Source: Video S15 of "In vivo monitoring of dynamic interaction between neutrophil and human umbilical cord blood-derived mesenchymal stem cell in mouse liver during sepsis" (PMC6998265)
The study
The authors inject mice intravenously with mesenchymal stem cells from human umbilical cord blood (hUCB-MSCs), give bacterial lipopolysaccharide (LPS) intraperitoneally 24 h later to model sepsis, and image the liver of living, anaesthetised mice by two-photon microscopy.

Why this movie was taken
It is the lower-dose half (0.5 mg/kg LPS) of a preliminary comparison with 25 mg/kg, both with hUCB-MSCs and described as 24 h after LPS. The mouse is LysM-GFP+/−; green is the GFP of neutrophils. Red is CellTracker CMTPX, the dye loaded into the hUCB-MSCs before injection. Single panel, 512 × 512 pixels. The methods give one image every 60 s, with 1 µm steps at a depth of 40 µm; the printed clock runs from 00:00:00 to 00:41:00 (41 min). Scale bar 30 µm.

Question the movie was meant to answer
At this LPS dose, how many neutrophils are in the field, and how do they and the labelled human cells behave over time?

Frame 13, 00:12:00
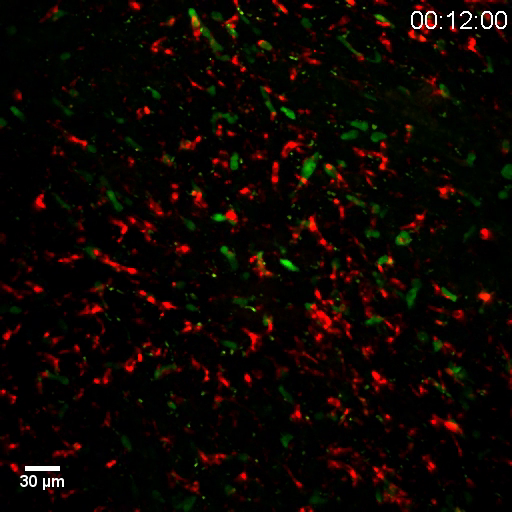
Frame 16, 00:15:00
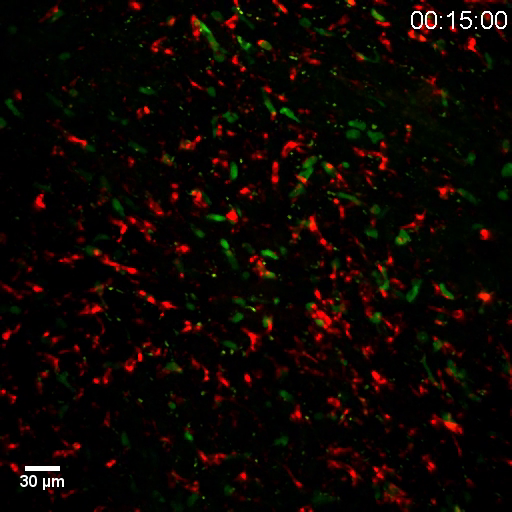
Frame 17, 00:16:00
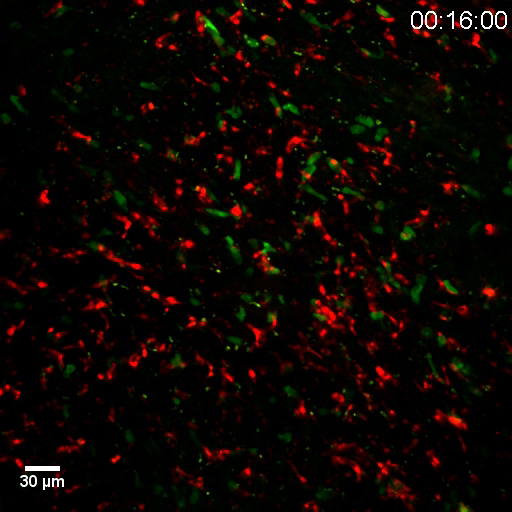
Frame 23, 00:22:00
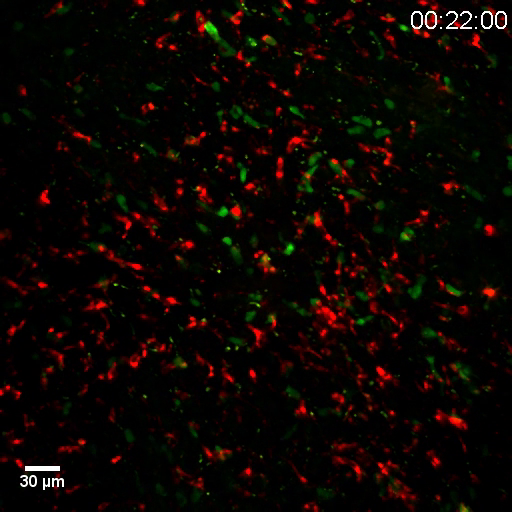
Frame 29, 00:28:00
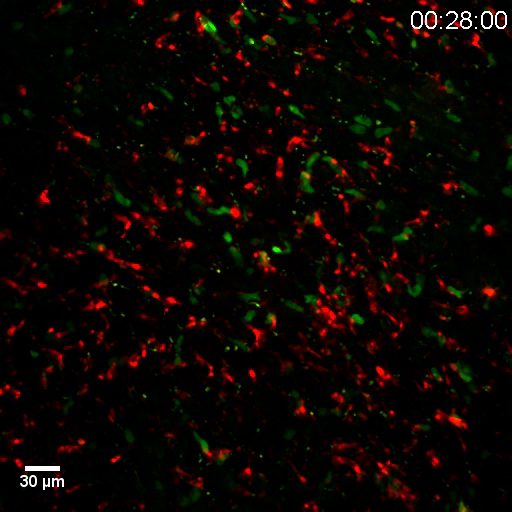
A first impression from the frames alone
A dim GFP-positive cell hauls a CMTPX particle for about half an hour, with the cargo at the rear again after each reversal. Seen (from the notes' minute-by-minute tracking): a dim GFP signal and a small CMTPX particle move together at roughly 5-6 µm/min. After each turn the GFP leads and the particle ends up behind, while most nearby CMTPX stays fixed. Inference: chance overlap in depth is unlikely, so the particle is attached to or inside a host cell. Repositioning to the rear suggests that it follows the cell's polarity, as a uropod-held particle or a phagosome behind the nucleus would. Established: LysM is also expressed by monocytes, so the low GFP may mean the carrier is not a neutrophil. If common, this would spread human-cell material and dye away from where the MSCs lodged, and CMTPX position would stop reporting MSC position.

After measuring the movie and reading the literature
Immune cell carries stem-cell debris behind it
In a living mouse liver, one faint host immune cell crawls back and forth for about half an hour with a speck of dye-labelled material, probably from the injected human stem cells, and after each of three turns the speck ends up at its tail again.

What was not testable first: without z-stacks, cell-type labels or a human marker, neither uptake, the carrier's identity nor the speck's origin can be shown. What can be seen is one cell in one movie, with partial support elsewhere.

From frame 7 to 36 a faint GFP cell and a compact red particle cover about 160 µm of path together at 5-6 µm/min, through a sharp turn at frame 14 and two reversals near frames 21 and 29, ending 29 µm from the start. They are never more than 8 µm apart, their steps correlate at 0.88, and they leave the image in the same minute, while the red bodies around them stay still. Chance overlap in depth is not credible. The particle is far redder than the autofluorescent granules.

The particle is behind the cell in 24 of 28 minutes, more consistently than any of 22 shifted pairings of headings, and is at the rear again after 3 of 3 turns. The return is not immediate: after the last reversal the particle leads for two to three minutes, draws level, and only then falls behind. That resembles a cell making a new front at its old back, as neutrophil-like cells in channels do in several steps. The other reversal looks more like a U-turn, and the last one passes a static red speck, so this stays a hint.

The carrier's GFP is below all 55 other motile tracks and it is among the faster ones. This leans towards a monocyte, but depth could dim it. Inside versus stuck to the tail is undecided.

Two other cells in this movie trail cargo, in 5 of 5 sampled frames each. Of five other movies, S8 and S9 show red at the rear of a GFP cell by eye, S9 in both directions. S16 has a dim carrier whose cargo is central, which does not support a rear rule. S3 has no clear case, and S4, without LPS, has too few moving cells to be a control.

Most of this is known. The source paper reports neutrophils carrying engulfed human cells, though not the cargo's position. A 2013 marrow study with the same reporter described a GFP-dim cell carrying human stem-cell debris and suggested a monocyte. What remains is cargo position through turns in one liver cell: a modest addition. A red spot here is not necessarily a stem cell in place; how common carriers are was not measured.

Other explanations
1. Particle stuck outside on the uropod and dragged. For: it usually sits at the very back, up to 8 µm from the centroid. Against: nothing decisive. About 25%.
2. Chance overlap at different depths. For: 2D display. Against: 29 consecutive steps, correlation 0.88, three turns, joint disappearance. Under 3%.
3. Autofluorescent granule or bleed-through. For: no dye-free control with an open red channel; Fig. 3 controls use Texas Red-dextran. Against: R/G about 5 versus 0.4-1.4 for granules, and the brighter GFP cell nearby is mostly green. About 5%.
4. Drift, spliced or repeated frames. Against: static neighbours fixed, one corrected jump. Under 1%.
5. Dim neutrophil rather than monocyte. For: depth dims signal; speed and elongated shape fit. Against: dimmest of 55 motile tracks while its red cargo is bright. About 45%.
6. The reversals are U-turns with the original tail kept. For: turn at frame 14; the cell appears to fold over the particle at frames 20-22 (1 of 2 reversals). Against: at frames 30-31 the particle leads and the cell overtakes it (the other). Split 1 to 1; not settled at 1 frame/min.

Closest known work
PMC3625565 (Stem Cells Int 2013; passages opened), the nearest: LysM-GFP mice, labelled human MSCs, LPS, two-photon imaging of calvarial marrow. An hMSC breaks up, LysM+ cells take up fragments, and one carrier, dimmer than nearby neutrophils and so suggested to be monocytic, migrates away, at high speed per the supplement legend. Same: reporter, kind of labelled cell, carriage, dim carrier, monocyte inference. Differs: marrow not liver; the passages read give no cargo position or behaviour at turns.
PMC6998265 (source; read): carriage in liver (S8, S9), no statement on cargo and polarity.
PMC8595366 (passages opened): polarised neutrophils often U-turn; neutrophil-like cells in channels repolarise in several steps. Fits the delayed return to the rear; no cargo in the passages read.
PMC6763726 and PMC3458305 (abstract openings only): monocytes phagocytose MSCs; infused mouse MSCs are short-lived and do not pass the lungs.
Left as new: only the cargo's position through turns, in one tracked cell.

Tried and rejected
A first brightness comparison put the carrier at the 60th percentile, because its peak list included noise and granules; comparing whole motile tracks put it below all 55, and that is used, although depth is not controlled. Automated search for cells with red in over 60% of frames gave 6 of 55 motile tracks in S15, 1 of 49 in S16, 3 of 43 in S3 and 0 of 3 in S4; by position mostly slow cells near static red, so not used as carrier frequency or LPS comparison. That search's one S16 hit was not the carrier seen by eye, so it also misses cases. The S16 candidate near (465,255) does not migrate. Whether the particle was torn from the strand cannot be told: GFP is beside the strand in frames 1-6 and the speck is not resolved until about frames 7-9. Searches for phagosome or cargo position in migrating leukocytes returned no direct match. S8 and S9 were judged by eye, not tracked.

